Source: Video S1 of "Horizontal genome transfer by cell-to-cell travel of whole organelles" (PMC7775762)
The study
The authors graft tobacco (Nicotiana tabacum) plants or callus tissue carrying different fluorescent and resistance markers, and use live confocal and electron microscopy to study how plastid genomes get from cell to cell at the graft junction.

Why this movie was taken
It shows callus tissue kept in the light with sucrose as an external source of reduced carbon; a companion movie shows callus kept in darkness without external carbon. It is a single-panel live confocal movie. The legend does not give the plant line or colour key. In the paper's figures, plastid-expressed dsRed is usually shown in green and chlorophyll in red (overlap would look yellow), and cell walls are stained with calcofluor white; the green, red/yellow and white here probably follow that scheme, but this is not confirmed. No clock or scale bar is visible in the frames supplied, and the frame interval is not stated. The lower part of the last frame is black, probably an incomplete scan.

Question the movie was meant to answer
How much, and in what way, do plastids move inside callus cells under these growth conditions?

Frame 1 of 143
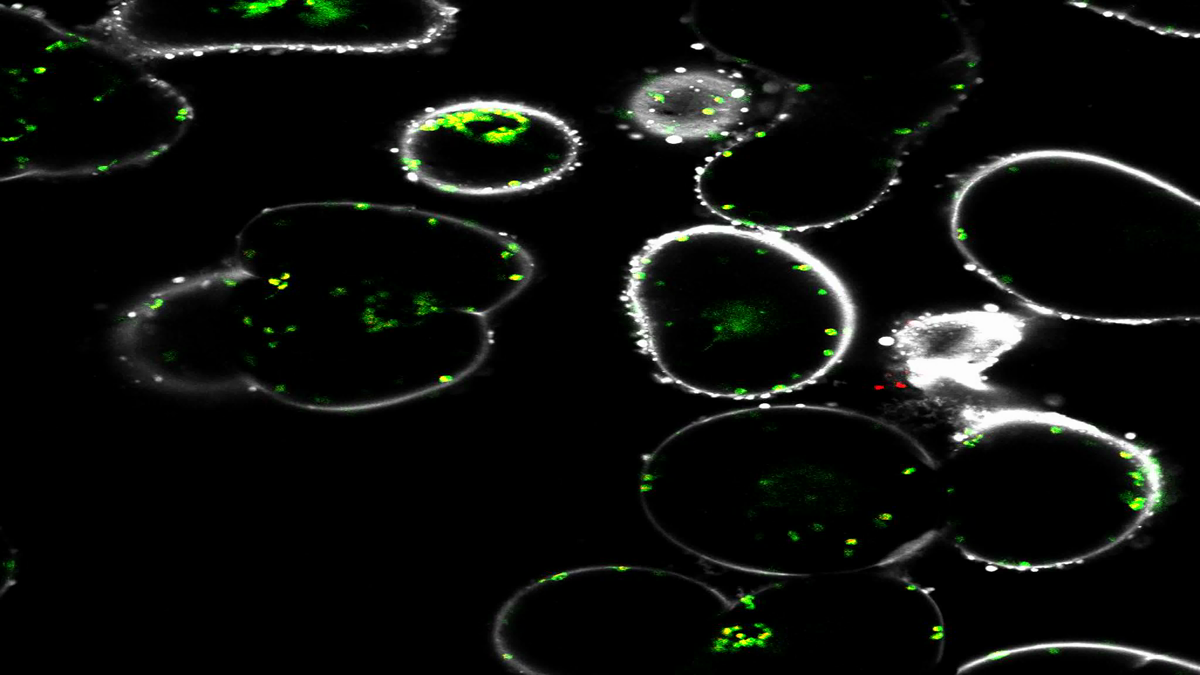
Tobacco callus is a loose mass of dedifferentiated cells, each largely filled by a vacuole that confines the cytoplasm to a thin layer under the wall, a pocket around the nucleus and strands crossing between them. Plastids travel in this cytoplasm; in other plant cells, myosin motors on actin drive their movement, directly or through streaming, at the cost of ATP. Here light and sucrose should keep energy plentiful, so the movie asks how far plastids range within cells. That matters for grafting, because a plastid must reach the cell periphery before it, or its genome, could cross to a neighbour.

The cells look rounded and turgid. Many plastids sit singly or in small groups just inside the calcofluor-stained wall, while others gather in interior clusters, probably around nuclei. Most carry the presumed dsRed marker, and only some overlap clearly with chlorophyll, suggesting uneven greening. The intensely stained, shrunken bodies are probably dead or collapsed cells; nearby chlorophyll-like spots lack the plastid marker. Adjoining cells often show no stained partition, but dye may simply not reach shared walls, so this is not evidence of openings. One frame shows distribution, not motion.

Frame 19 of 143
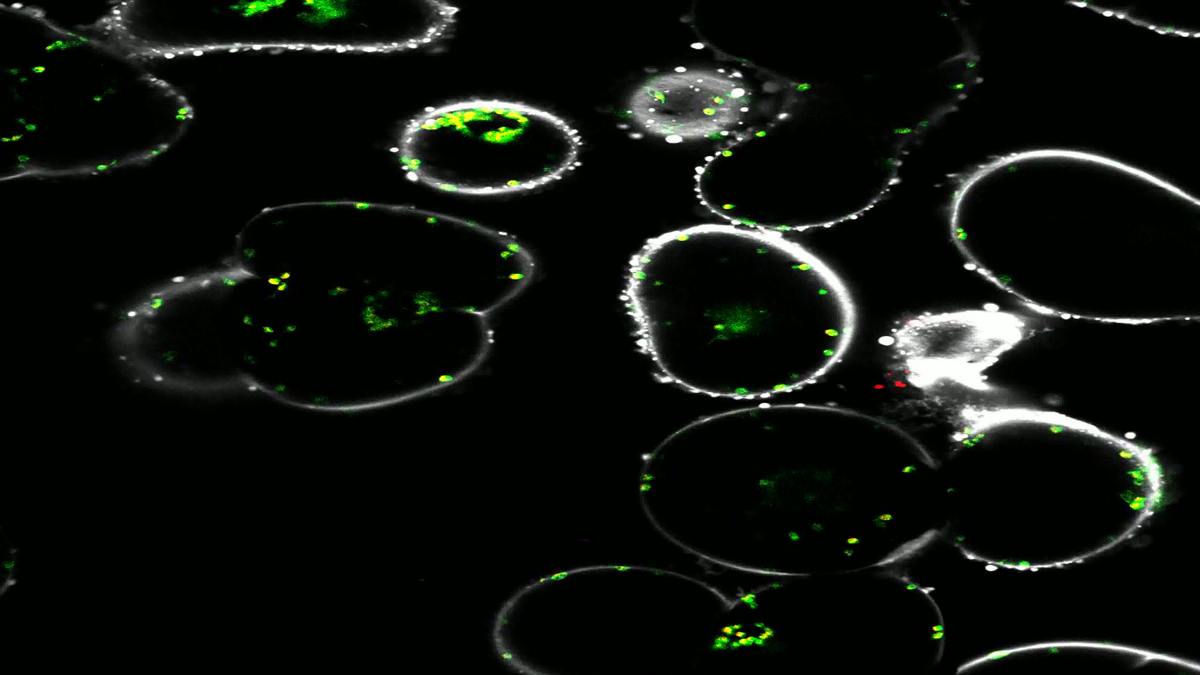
Plastids are moving unevenly within these cells: those under the wall mostly stay parked, while the interior groups shift slightly. Around the thick-walled central cell and its neighbours, individual plastids keep nearly the same positions along the wall, so the cortical cytoplasm shows no sustained bulk streaming past them. They may be tethered to cortical actin or lie in slow-moving cytoplasm.

In the middle of that central cell, the diffuse plastid-marker patch changes shape, and a compact bright spot becomes clearer at its edge. The patch is probably plastids around an out-of-focus nucleus, with one moving into the optical section. A thin extension reaches from the patch toward the wall and stays visible throughout, so it is a lasting structure: either a stromule, a stroma-filled plastid tubule, or marker in a cytoplasmic strand. Interior groups in neighbouring cells rearrange only slightly. No plastid visibly crosses a cell boundary, and without a frame interval, this limited displacement cannot be given a speed.

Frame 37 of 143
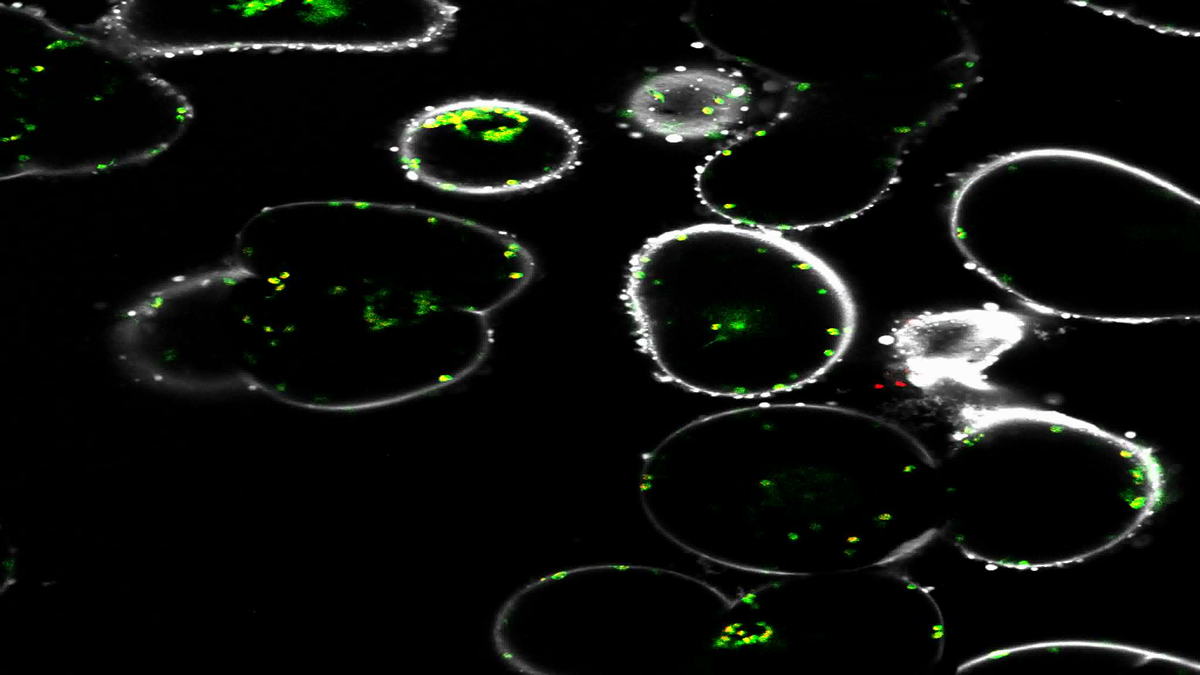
Plastids in this callus remain mostly parked, with movement confined to short local shifts. In the thick-walled central cell, the compact plastid beside the diffuse interior patch now stands apart as a distinct spot, and a second compact plastid has condensed out of the patch itself, while the plastids under the same wall keep almost the same positions and spacing. Cytoplasm around the probable nucleus therefore seems more mobile than the cortical layer, perhaps because actin-based transport or vacuole-driven shifts of strands act there. A small change in depth could also sharpen both spots.

The thin extension from the patch persists and its base brightens, so it is not a brief protrusion; stromule and cytoplasmic strand both remain possible. In the lower cells, interior plastids rearrange by little more than their own width, and a faint one becomes visible beneath the upper wall of the large cell, probably entering the optical section. Walls and the collapsed bodies hardly shift, so specimen drift cannot explain the changes. No plastid visibly crosses between cells.

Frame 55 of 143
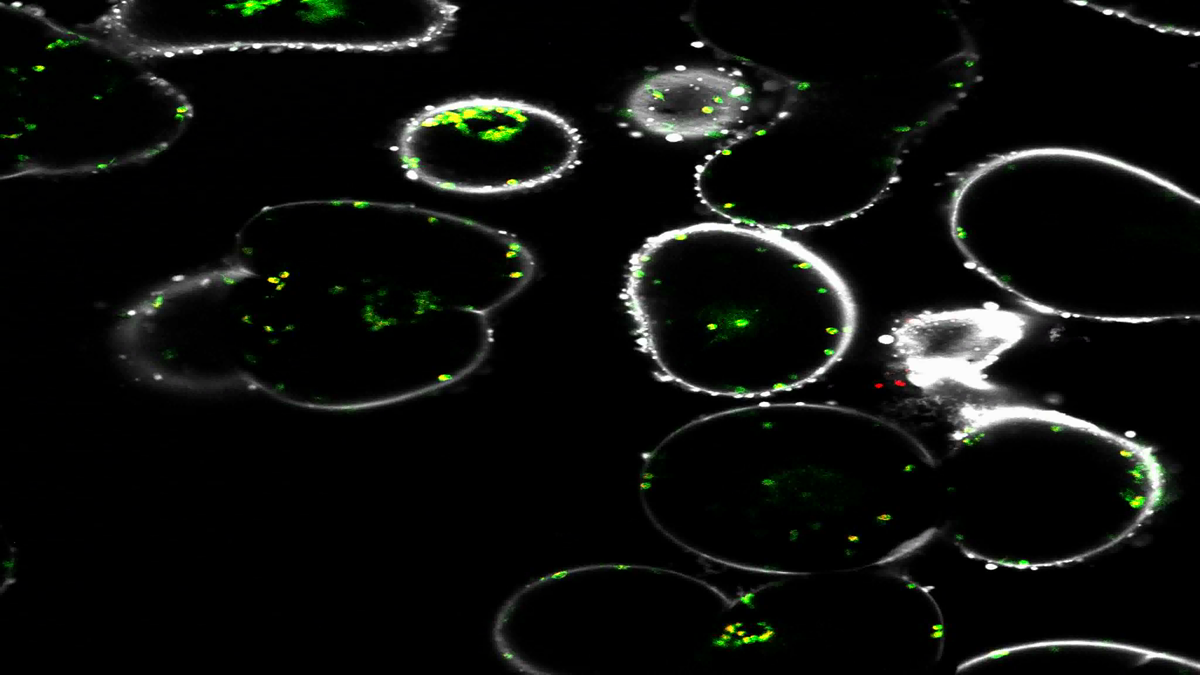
Plastids around the probable nucleus of the thick-walled central cell continue to rearrange slowly while those under its wall stay parked. The two compact plastids move apart by a little under one plastid width, and chlorophyll becomes visible in the second, which had shown mainly the plastid marker. Greening is unlikely to be seen so directly; the plastid has more probably moved squarely into the optical section. The thin extension persists while its swollen base dims. That fits a cytoplasmic strand or a long-lived stromule tilting slightly in depth better than a tubule retracting.

In the large cell below, a couple of interior plastids dim while their neighbours hold position, most likely by slipping out of focus, and the plastid beneath the upper wall sharpens in place. This suggests some movement in depth that a single plane under-reports. Cortical plastids in all the cells keep their spacing, consistent with anchoring or with very slow cortical cytoplasm. Abundant light and sugar are therefore not producing visible long-range streaming here, and no plastid crosses between cells.

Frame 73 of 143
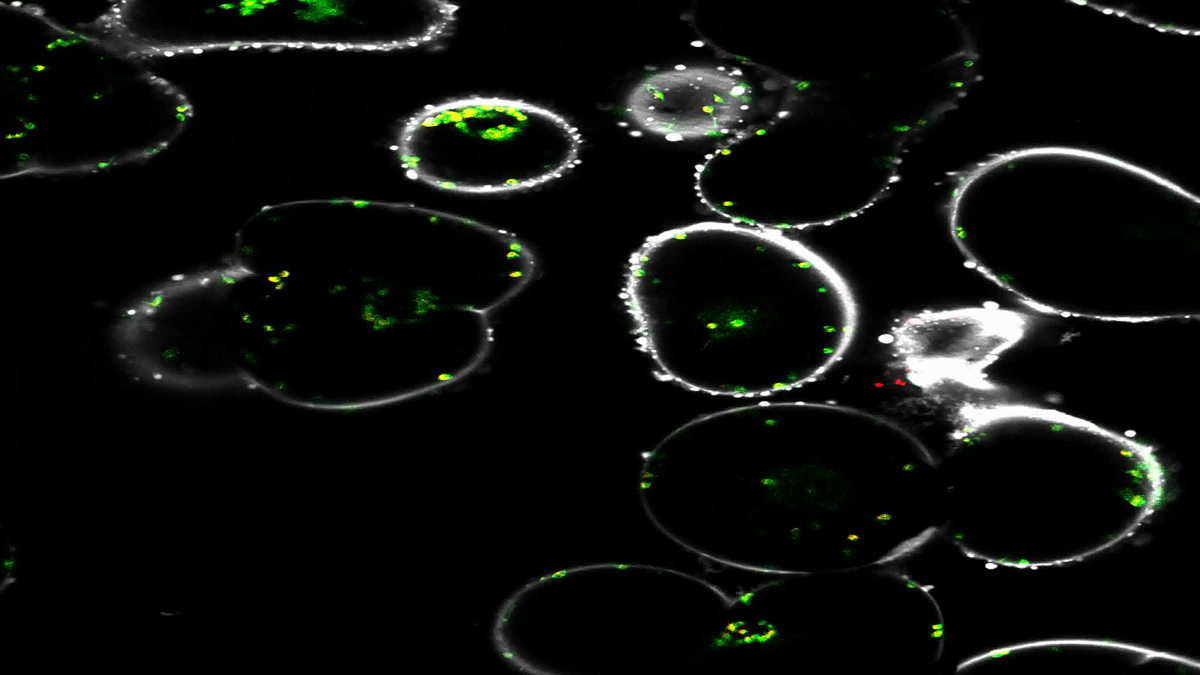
Plastids in this callus are still jostling locally rather than travelling, but a thin plastid-marker thread now appears in the small, diffusely dye-stained body above the central cell. It reaches from a marker-bearing patch at the body's edge and becomes continuous with one plastid inside, while both ends stay in place. This is probably a stromule, either extending or tilting into the optical section; one plane cannot separate these. Stromules in tobacco relatives run along microtubules with actin as anchor points [PMC5815851], though neither is labelled here.

In the thick-walled central cell, the two compact plastids stay paired, and their gap narrows slightly. Their earlier separation was therefore not the start of directed transport. It looks more like back-and-forth wandering, as expected if plastids are loosely held in perinuclear cytoplasm. The thin extension persists on the same side of the patch, which favours a lasting strand or long-lived stromule.

In the lowest pair of cells, the plastids clustered around a dark centre, probably a nucleus, shift slightly sideways without dispersing. Plastids along the walls keep their spacing, and none visibly crosses into a neighbour.

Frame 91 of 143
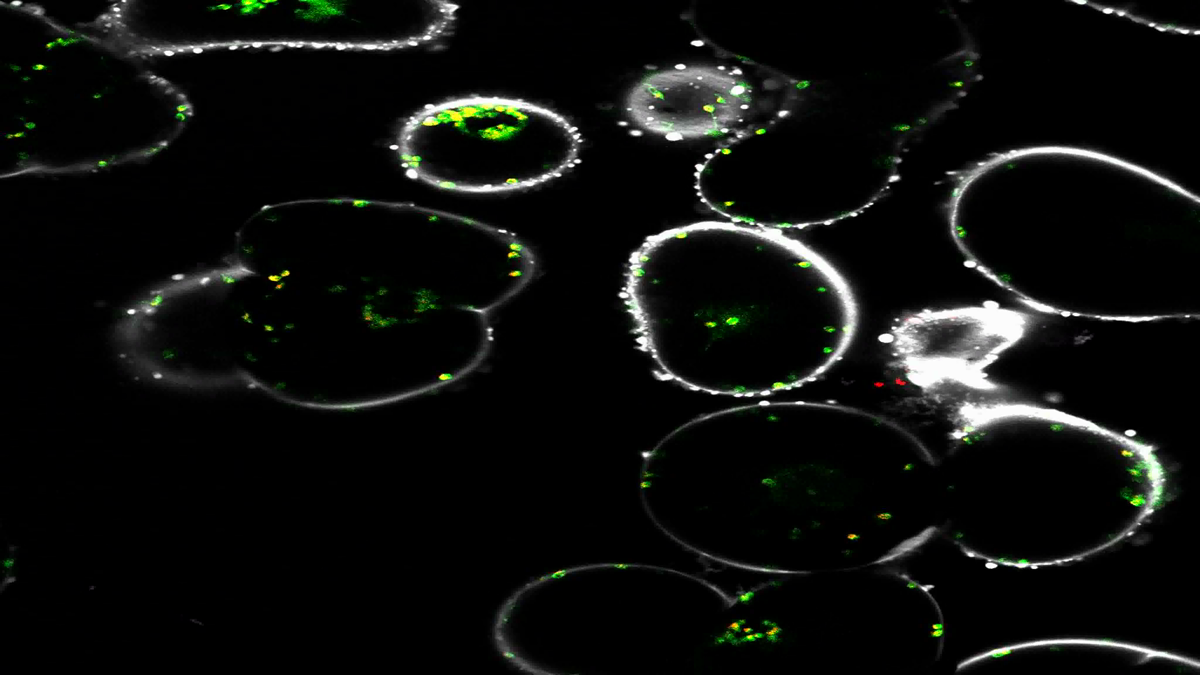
Plastids in the interior clusters keep rearranging over less than about one plastid width while cortical plastids hold their places, so these cells still show local jostling rather than streaming. The clearest change is in the lowest pair of cells, where the ring of plastids breaks up on its far side and dims, and the group edges sideways, relative to nearby walls. One plastid inside the ring moves slightly into the dark centre, which otherwise stays open. If a nucleus lies there, the plastids are probably sliding over its surface and partly out of the optical section.

In the thick-walled central cell, the paired plastids close part of their gap, and the thin extension remains in view with a fainter base, so it outlasts these small rearrangements. In the dye-stained body above, the new marker thread persists with both ends in place. The plastid beneath the upper wall of the large cell below draws nearer to that wall, an early sign of more sustained movement than the jostling elsewhere.

In the lobed cell, an interior plastid dims gradually, by leaving focus or by marker bleaching. No plastid crosses a boundary. Anchoring or slow cytoplasm could each explain the stable cortex; this movie cannot separate them.

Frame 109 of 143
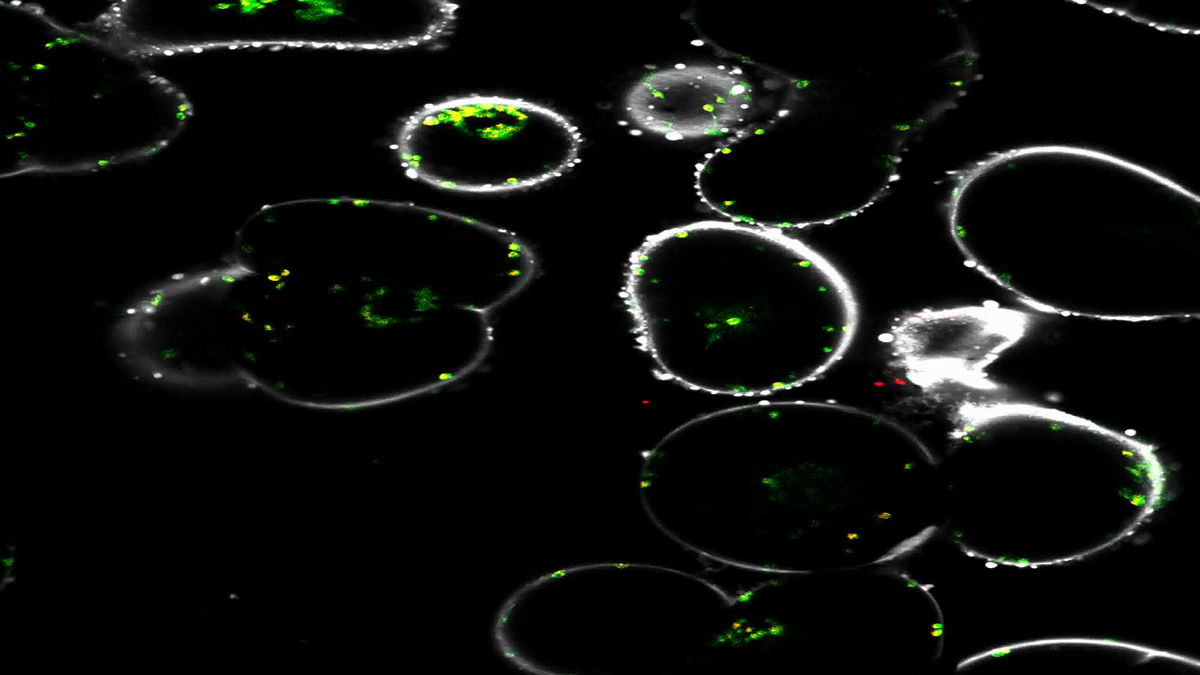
Plastids around the probable nucleus of the thick-walled central cell hold their spacing: the smaller of the pair dims but stays clearly apart from its partner, by about one plastid width edge to edge. It has probably slipped partly out of the optical section, so the pair shows movement in depth rather than approach. The extension on the same side keeps its thin outline while its base swells and brightens, still compatible with a strand or stromule shifting in depth.

The lowest pair's cluster flattens, spreads slightly sideways and fades further, again pointing to plastids leaving the plane as the group slides. In the large cell above it, an interior plastid fades, while the plastid beneath the upper wall brightens and keeps moving toward and along that wall. Its steady course contrasts with the confined wandering elsewhere and could reflect transport on actin or a slowly moving strand.

Chlorophyll-like specks without plastid marker appear outside the cells, and one drifts slowly. They are probably debris, possibly from broken cells, carried passively. Most other plastids along the walls stay parked, and none visibly crosses a boundary.

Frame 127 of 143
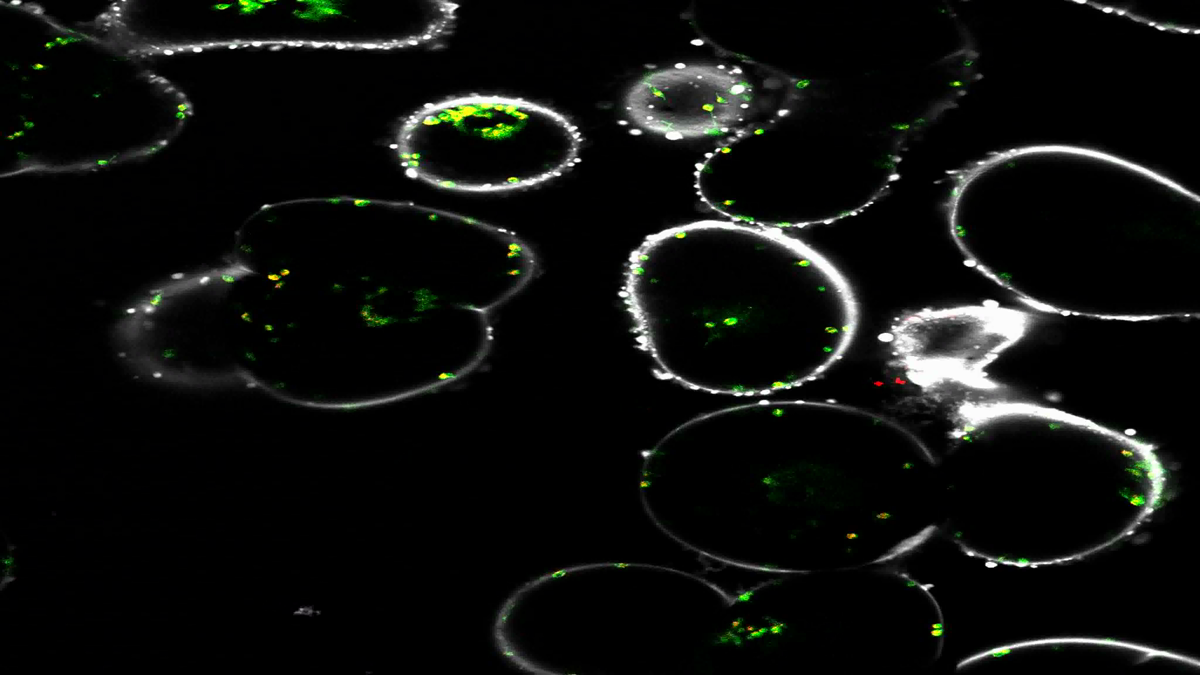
Plastids around the probable nucleus of the thick-walled central cell draw slightly closer and then part again: the gap between the pair shrinks to its narrowest about midway, and the smaller one brightens briefly, but a clear space always remains. This extends the pattern of confined, back-and-forth movement, perhaps from transient actin pulls or shifting cytoplasm. The thin extension holds its outline through most of the interval and is fading at the end, so a strand or stromule leaving the optical section is plausible.

In the large cell below, the plastid beneath the upper wall brightens and creeps along the wall, still the most directed movement in view. The lowest pair's cluster reshuffles without dispersing. Most other cortical plastids stay parked, and the marker thread in the dye-stained body persists.

Outside the cells, a calcofluor-stained fragment drifts about six plastid widths, farther than any plastid visibly moves inside. Walls hardly shift, so the surrounding fluid probably carries it; such drift says nothing about plastid motility. No plastid visibly crosses a boundary.

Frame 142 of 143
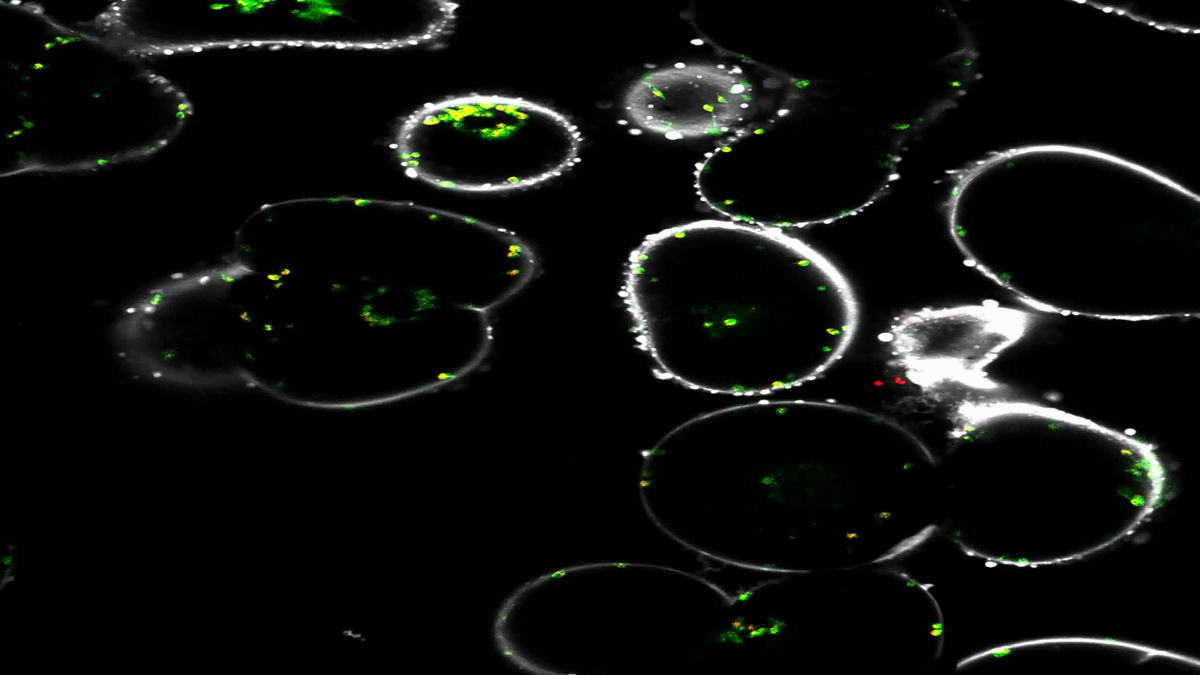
Plastids end the movie much as they have behaved throughout, most of them jostling within interior clusters or parked under the walls. In the small oval cell, the crowded cluster keeps its shape and the dark gap it surrounds, probably a nucleus, stays open, so even a dense group of plastids hardly rearranges. The lowest pair's cluster only reshuffles. In the thick-walled central cell, the pair moves slightly farther apart, and the thin extension disappears early in the interval, leaving a blurred base. Retraction and loss from the optical section would look alike, so its identity is unresolved. The plastid beneath the upper wall of the large cell slows close to that wall.

The calcofluor-stained fragment keeps drifting and a chlorophyll-like speck appears briefly outside the cells, both probably carried by the medium.

Under light and sucrose, then, visible plastid motion is mostly local and confined, and no plastid crosses a boundary. Transfer could be too rare or slow to catch here. Whether carbon or light supply limits motility requires comparison with callus kept dark and carbon-free.

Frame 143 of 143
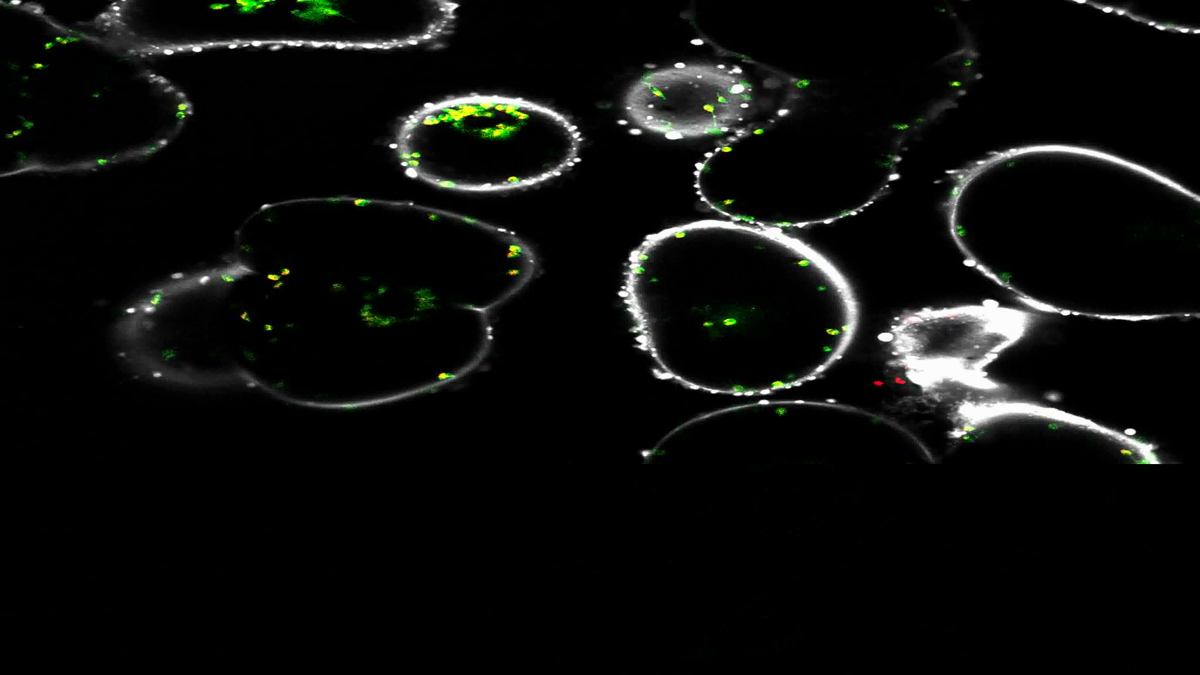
Plastids do not visibly move over this single-frame step. In the part of the callus that was recorded, the perinuclear group in the thick-walled central cell, the crowded cluster in the small oval cell and the plastids parked under the walls all keep their places. The lower cells are missing because the image is blank there, probably from an incomplete scan, so their loss is not biological, and nothing can be said about their plastids here.

The step is still informative: individual plastids can be matched one to one between consecutive frames, so the jostling described earlier builds up gradually and is unlikely to be fast streaming missed between frames. That fits plastids loosely held in slow cytoplasm, probably by actin, although neither actin nor myosin is labelled. Without a frame interval this remains a relative statement, and one optical plane could miss movement in depth. No plastid visibly crosses a cell boundary.

